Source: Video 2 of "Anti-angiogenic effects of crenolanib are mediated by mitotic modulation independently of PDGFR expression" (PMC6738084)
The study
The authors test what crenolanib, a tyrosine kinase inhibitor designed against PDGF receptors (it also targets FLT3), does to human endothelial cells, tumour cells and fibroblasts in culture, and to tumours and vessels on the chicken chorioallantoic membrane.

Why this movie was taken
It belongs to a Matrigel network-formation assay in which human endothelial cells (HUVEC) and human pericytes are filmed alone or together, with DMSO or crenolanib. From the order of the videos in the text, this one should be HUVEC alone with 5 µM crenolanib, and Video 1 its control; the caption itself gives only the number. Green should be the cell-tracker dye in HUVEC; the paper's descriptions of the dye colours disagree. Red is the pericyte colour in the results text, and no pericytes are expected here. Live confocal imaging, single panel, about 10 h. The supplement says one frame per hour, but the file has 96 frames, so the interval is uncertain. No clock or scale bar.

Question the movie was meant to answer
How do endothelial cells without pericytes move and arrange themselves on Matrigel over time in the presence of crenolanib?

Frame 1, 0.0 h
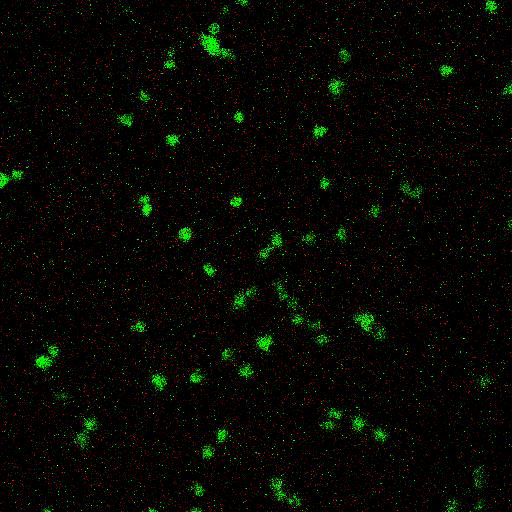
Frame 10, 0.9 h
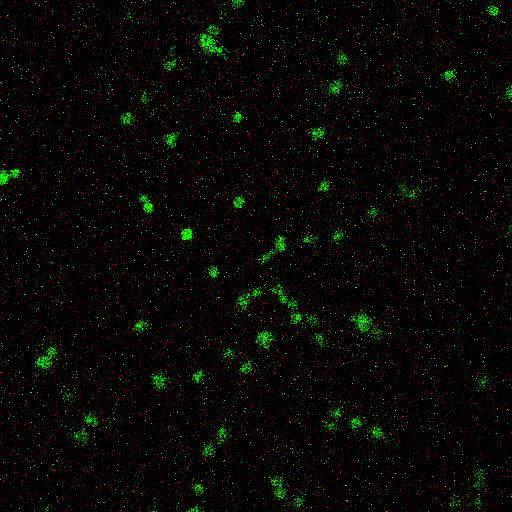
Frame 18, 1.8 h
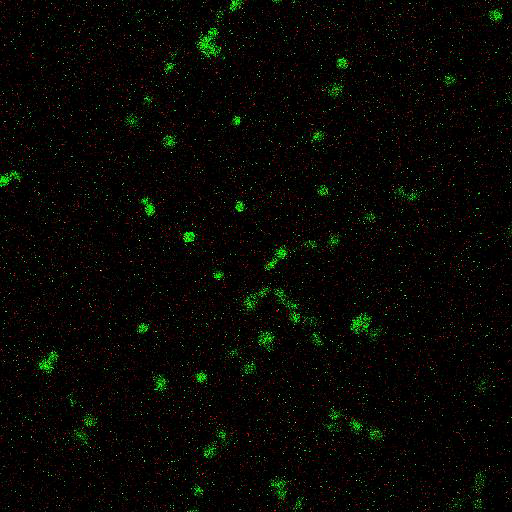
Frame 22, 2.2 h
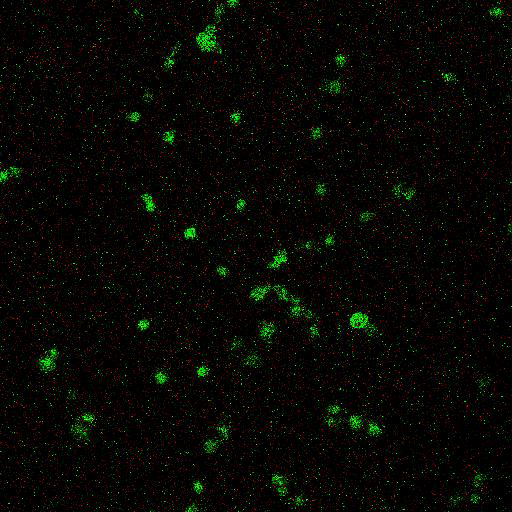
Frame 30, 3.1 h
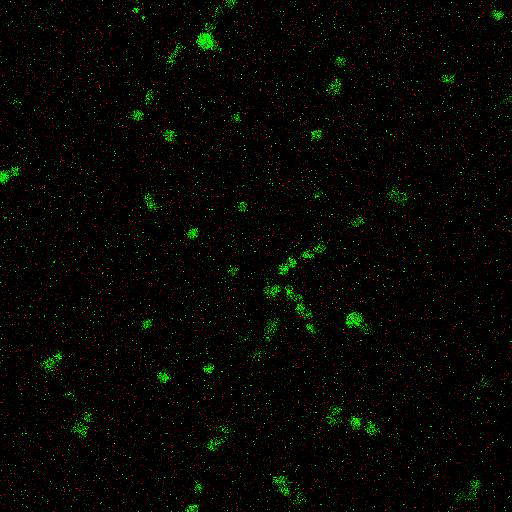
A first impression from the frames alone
Attraction to the hub depends on direction: two round cells at similar distance move by very different amounts. Seen: after allowing for the shared upward drift, the lower-left round cell moves almost five cell diameters toward the hub by 9.1 h. The bright isolated cell above and left starts at a similar distance but moves only about half a diameter. The cell just outside the mover also lags, so the gap between those two roughly doubles. The mover lies on the line through the lower strand and the upper file; the static bright cell does not. Its advance is nearly steady until about 9 h, after net convergence elsewhere has ended, and it looks slightly elongated along that line in some frames (about 4.5, 8.2 and 9.7 h). Inference: a traction field that falls off only with distance does not explain this. Force may be carried along the axis of the contracting strands, with gel aligned there guiding or dragging the cell, or this cell may be actively crawling along the axis. This refines the simple nearer-moves-more account in the notes.

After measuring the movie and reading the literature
Cells in line with a cluster approach it
In one film of blood-vessel cells given crenolanib, cells lying in line with a shrinking cell cluster moved towards it more often than cells off to the side (6 of 7 against 3 of 12), and one of them kept approaching after nearby cells had stalled or sprung back; whether it crawled or was carried by the gel was not tested.

What could not be tested comes first: there are no beads in the gel, no second field with crenolanib, and no control movie in which single cells stay separate. Cause is therefore open.

The first reader noticed that two lone cells at similar distances from the central cluster fared differently, and inferred that attraction depends on direction. The movement is there. With drift removed, the lower-left cell moves 48 px, nearly five diameters, towards the cluster by frame 87; the bright upper-left cell 6 px; the cell outside the mover 16 px. The gap behind the mover grows from 38 to 66 px. The suspected elongation is no greater than in other cells.

Beyond these cells, 6 of 7 cells in line with the strands moved inward more than 10 px, against 3 of 12 off to the side. The pattern survives scanning all axes (p about 0.001-0.002) and dropping the mover. A stricter shuffle that keeps neighbours together ranks it 1 of 22, about p 0.05 at best. It has a simpler competitor: distance to the nearest strand cell predicts both named cells at frame 49 to within 4 px, and adding the axis does not improve that prediction. One off-axis cell near an arm moved 39 px. A long contracting body would give both patterns.

Timing separates two stages. Until frame 49 the mover keeps nearly the same distance from the strand cells ahead, as if carried. In frames 61-88 it makes another 17 px while two other on-axis cells and one off-axis cell move outward 8-14 px. Interpolating from surrounding cells leaves 11 px unexplained, above the 90th percentile in every window and subset tried. Yet it ranks 4th of 35, one of the higher three is a cell moving outward, and over the whole movie the excess is borderline. I infer early gel transport, then either uneven gel pull (50%) or crawling (40%). No bridge to the strand is seen, though the test detects one elsewhere.

The five other movies neither repeat nor refute this. In the same movie one cell near the upper strand also closes in late, 88 to 54 px, but joins another cell on the way.

The source paper plots endpoint network length; its supplementary Fig. 3A picture could not be opened. The nearest opened paper shows HUVEC pulling Matrigel as networks form; strain-guided models and drag-corrected approach to a contracting source also exist. What remains is one field's example, with one clear late mover; nothing can be said about a drug effect.

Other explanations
A. Distance to the nearest strand cell, not angle: enough for both named cells early; fails late, missing cell 11 by 23.8 px at frame 87, when the axis still correlates with its residuals (p=0.008). About 45% that it suffices for the early phase; overlaps the axis account because strand ends lie on the axis.
B. Uneven passive gel pull on the mover late: cell 9 behind (+7.1 px) and 33 ahead (+7.4) still move in, so some late pull exists; the mover's 17.4 px needs a steep local gradient. About 50%.
C. Late shift of the region rightward: 35, 27, 13, 11 and 9 share it, while 8, 3, 33 and 2 do not, and interpolation leaves 11 px. Under 15% as whole cause.
D. Cell tether: no green bridge between mover and cell 33 in 4 of 4 quarters (1.22±0.87, -0.01±0.84, 0.50±0.71, -0.22±0.85); the same test detects one in pair 22-18 (15.6±2.1). A dimmer process is possible. About 10%.
E. Chemotaxis or chance motility: cannot be excluded for one cell. A radial signal would not give the angular pattern unless the source is itself elongated, which it is. About 15%.
F. Drift, rotation or track swap: under 3%; the isolated cell is followed throughout.
(A, B and E overlap; figures do not sum to 100.)

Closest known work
Nearest: PMC6327038 (passages opened): HUVEC on bead-loaded Matrigel pull and gather the gel while networks form. Same: cells, gel, traction-driven assembly. Differs: no crenolanib; no per-cell displacement against angle in passages read; it reports limited elastic recovery after lysis, whereas some cells here move back.
PMC4133044 (passages opened): model of endothelial cells that strain the gel and extend along strain; suggests stiffer regions may channel stress between cells. Differs: simulation.
PMC6478854 (passages opened): macrophages in collagen approach a contracting source, velocities corrected for matrix drag; fibre alignment neither required nor sufficient. Differs: cell type, gel. It speaks against needing gel alignment.
PMC3382645 (passages opened): long-range anisotropic collagen compaction by smooth muscle cells, mainly perpendicular to the cell axis, unlike here.
PMC9280074: abstract opening only, not opened.
Left as new: only the tracked example, on-axis 6 of 7 against off-axis 3 of 12, and one late approach beyond neighbour motion, in crenolanib-treated HUVEC.

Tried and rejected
Rotation/scale fit: mover 48.4 -> 46.8 px only. Elongation as a sign of crawling: not distinctive. Tether: none seen, positive control worked. Axis effect due to the mover or to faint cell 38 alone: rejected; with both dropped r=0.65 at either time. Axis beyond nearest-strand distance: no gain in leave-one-out error at frame 49, small at frame 87 (11.8 -> 11.0). Early excess of the mover over interpolation: 8.7 px, unremarkable (median 6.6, p90 15.2). Whole-movie excess 24.9 px, barely above p90 24.6; thin-plate version 20.8, BELOW its p90 22.2. Size not unique: a pericyte-only movie without a hub reaches 18 px late local residual against the mover's 13.9. Track 20 ends at frame 62, so its later distances in a check are extrapolated and unused. Track 38 is faint and may swap between adjoining cells; counts are given with it, and without it are 5 of 6 on axis. A single-field on/off cut at 25 degrees was chosen after seeing the data.

